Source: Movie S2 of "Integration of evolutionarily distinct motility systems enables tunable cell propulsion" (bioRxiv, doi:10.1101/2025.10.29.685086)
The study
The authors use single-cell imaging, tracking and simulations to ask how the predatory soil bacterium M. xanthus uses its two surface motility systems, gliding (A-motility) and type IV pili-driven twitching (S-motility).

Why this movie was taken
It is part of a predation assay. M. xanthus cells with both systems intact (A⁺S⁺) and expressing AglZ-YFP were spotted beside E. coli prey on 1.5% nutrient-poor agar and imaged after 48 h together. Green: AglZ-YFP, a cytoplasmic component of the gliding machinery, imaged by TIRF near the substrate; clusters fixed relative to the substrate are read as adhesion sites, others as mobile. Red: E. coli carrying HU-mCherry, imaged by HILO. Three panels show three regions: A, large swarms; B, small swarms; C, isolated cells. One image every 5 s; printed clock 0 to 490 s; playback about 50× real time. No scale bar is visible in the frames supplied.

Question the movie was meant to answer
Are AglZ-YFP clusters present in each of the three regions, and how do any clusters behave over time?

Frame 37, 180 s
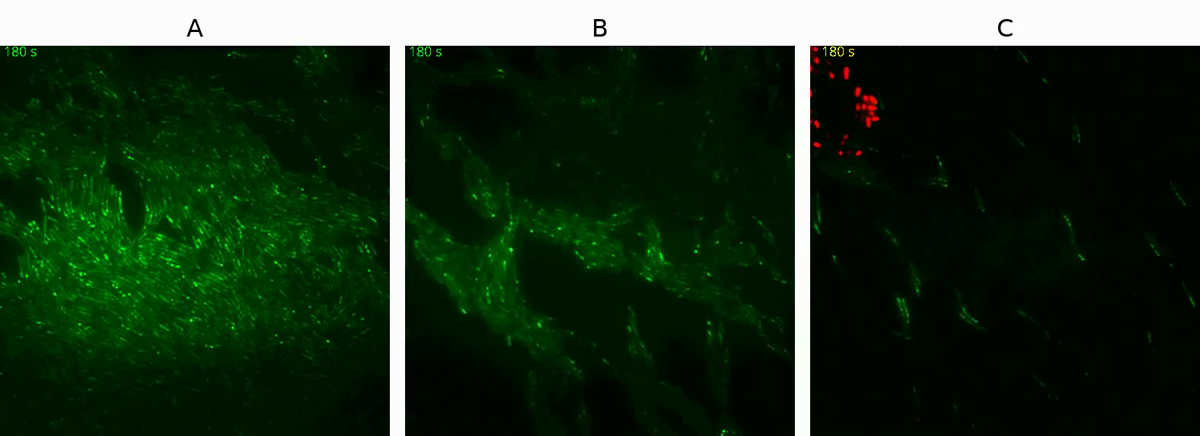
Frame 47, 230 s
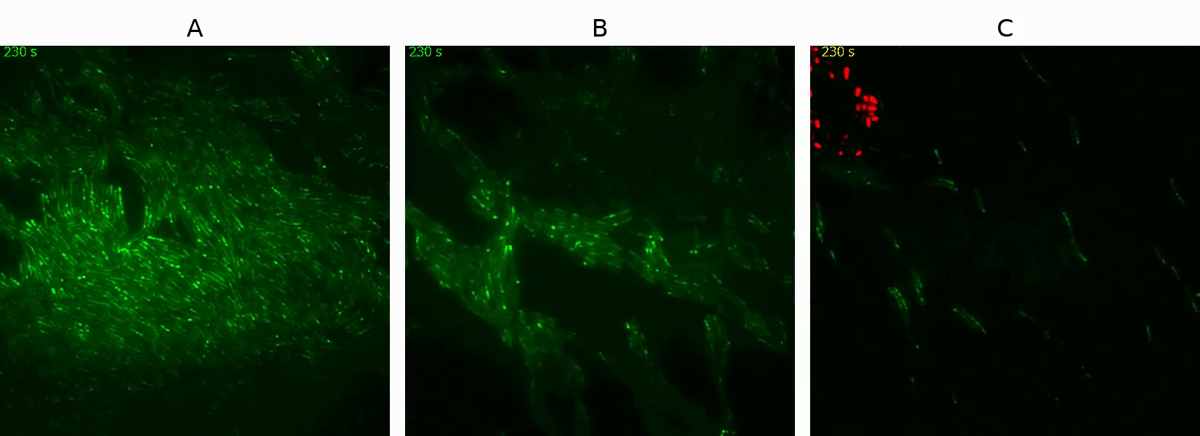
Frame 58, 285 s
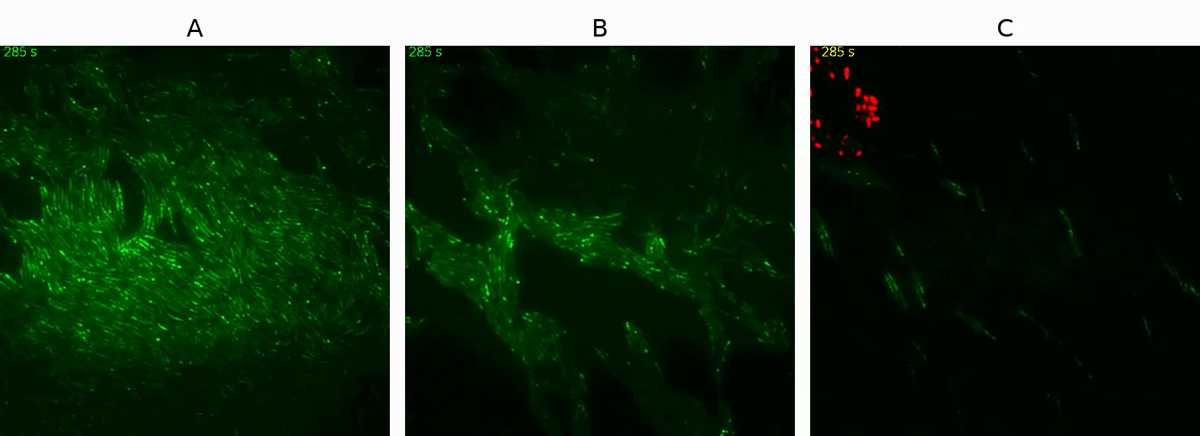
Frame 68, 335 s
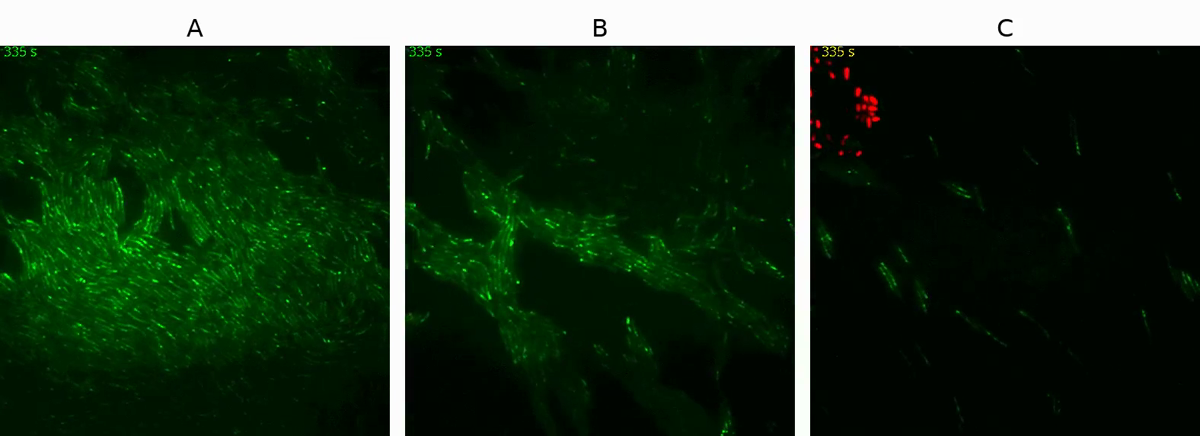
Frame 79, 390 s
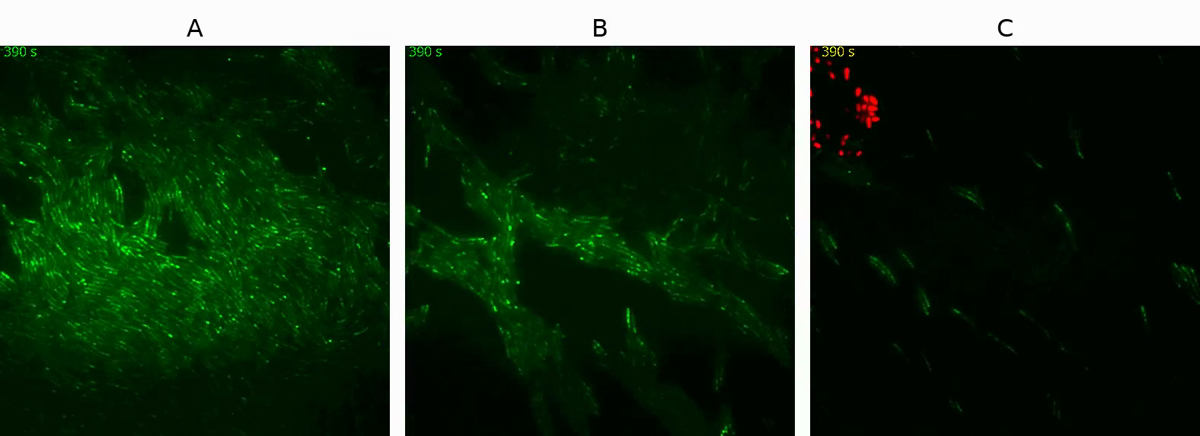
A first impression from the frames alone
A shrinking gap reopens as a three-cornered void where three cell orientations meet, like a -1/2 nematic defect. Seen: the small gap narrows to about half its area by about 180 s, then reopens as a triangle and widens several-fold until about 455 s. Cells line its three sides in three different directions and neighbouring streams merge at the corners. Just beside it, the cells below the central gap form a fan that becomes nested arcs, which resembles the comet-like bend of a +1/2 defect. Established: in dense M. xanthus layers, -1/2 defects have been reported to lose cells and open holes, and +1/2 defects to gather cells and start new layers. Inference: the hole may grow because active flows at a three-fold defect expel cells, with the arcs as its partner. The new element would be watching gliding clusters within such a defect pair. Wetness, agar relief or chance divergence of streams could also shape the gap.

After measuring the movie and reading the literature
Swarm hole keeps growing after its defect shifts
In one hole in one crawling sheet of Myxococcus bacteria, widening began while the cells around it met in a three-way pattern known to favour holes, but most of the growth came after that pattern had shifted a few micrometres aside, and on the sides of the hole facing away from it.

What is untested comes first. Cell flux was not measured, because fixed adhesion clusters would mislead optical flow; there is no height image, no second gap and no motility mutant. This is 1 gap in 1 panel, so cause is inferred.

A sheet of rod-shaped gliding cells behaves partly like a liquid crystal. Where three orientations meet, the pattern is a -1/2 defect, and in Myxococcus xanthus these are reported to lose cells and favour holes. The first reader saw a gap shrink, reopen as a three-cornered void and widen, and proposed such a defect as the driver.

The gap's history is real: it falls to half or less, grows several-fold and levels off near frame 92 at relative and fixed thresholds. Drift is negligible, its core becomes as dark as the older neighbouring gap, and that neighbour shrinks meanwhile.

The topology is real too, for the first half. Near the rim the charge is -1/2 in 33-39 of 42 frames (10-51), with the defect at the gap's left corner in 42 of 42, and a +1/2 lies under the central gap. Synthetic fields cut with the real void shapes gave the right charge in 94 of 96 tests.

The mechanism is only partly supported. From frame 52 the near-rim charge is 0 in 39-48 of 48 frames, and the -1/2 sits in the bridge, a median 21 px (about 3 um) from the rim, in 46 of 48. Yet 61-85% of growth follows. In frames 52-92 the side facing the defect loses 22 px2, while the other three gain 852. The gap also shrank early in its -1/2 phase.

Measurements against this reading: contours 22-26 px out still enclose -1/2 in 27-45 of 48 late frames, so on a wider view hole and defect have not parted. Brightening at the new defect site is partly the neighbouring gap's tip closing. A test over 25 other -1/2 tracks showed no cell loss, but also no difference from +1/2, and was weak.

My reading: the gap began to open at a -1/2 corner, then widened mainly as rims above, below and to the right receded. That streams part along cell axes is inferred from kymographs and one withdrawing cell. Relief, wetness or the coverslip laid on before imaging cannot be excluded.

The paper shows the gap as an unremarked still (Fig. 1f) and analyses only clusters. Two other movies opened hold no dense sheet. It is one case of a known association with a modest twist.

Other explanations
(1) -1/2 active outflux drives the whole opening, defect counted at the wider scale: predicted by published work; supported by the early phase and by the wide contours; against it, the defect-facing side does not grow after frame 52 and the gap shrank early in the -1/2 phase. About 15%; the decisive flux test was not run.
(2) Geometry only: a void with three tangential cusps has charge -1/2, so charge describes shape and need not cause growth. Fits shrinkage and growth under the same charge. About 15%.
(3) Wetness, agar relief, coverslip or cells leaving the TIRF field: a coverslip was laid on just before imaging and there is no height or phase image here. Cannot be excluded; about 8%.
(4) Bleaching, drift, focus or threshold artefact: <2%.

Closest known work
PMC11754464 (Han et al. 2025, opened by passages) is nearest: M. xanthus thin layers have +1/2 comets and triangular -1/2 defects, and -1/2 defects give net outflux and favour holes, citing Copenhagen et al. 2021 (Nat Phys, not opened). Same: species, defect types, hole at -1/2. Left as new: one followed hole whose near-rim charge drops to 0 during growth, with growth away from the defect. I did not see this in the passages read; the 2021 paper might contain it. 
PMC13469578 (opened by passages): simulated cell monolayers show no holes at -1/2; links the bacterial case to anisotropic friction. 
PMC11135144 (opened by passages): defects in fast swarming bacteria; no matching hole passage. 
PMC12368150 (M. xanthus streams; opening lines only).

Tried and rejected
Unmasked circular loops: charge depended on radius and late loops fell inside the void. 3-px smoothing: too noisy. Wide contours (22-26 px): late charge -1/2 in 27-45 of 48, and early -1/2 in only 16-27 of 42. Many-defect test in panel A: brightness change over 60 s +0.021 at -1/2 (CI 0.004-0.038, n=25 tracks) and +0.022 at +1/2 (n=27); no loss at -1/2, does not separate the signs, no positive control, underpowered. Central-gap winding unstable (-1/2 to +1), so only its area is used. Fixed-centre edge distances failed before frame 61. Fourier shape: no lasting dominant three-fold mode, so 'triangle' rests on sight. Earlier claim that the displaced defect sits where cells accumulate: narrowed, since void filling explains part of it. Optical-flow flux not run: fixed AglZ clusters would bias it.

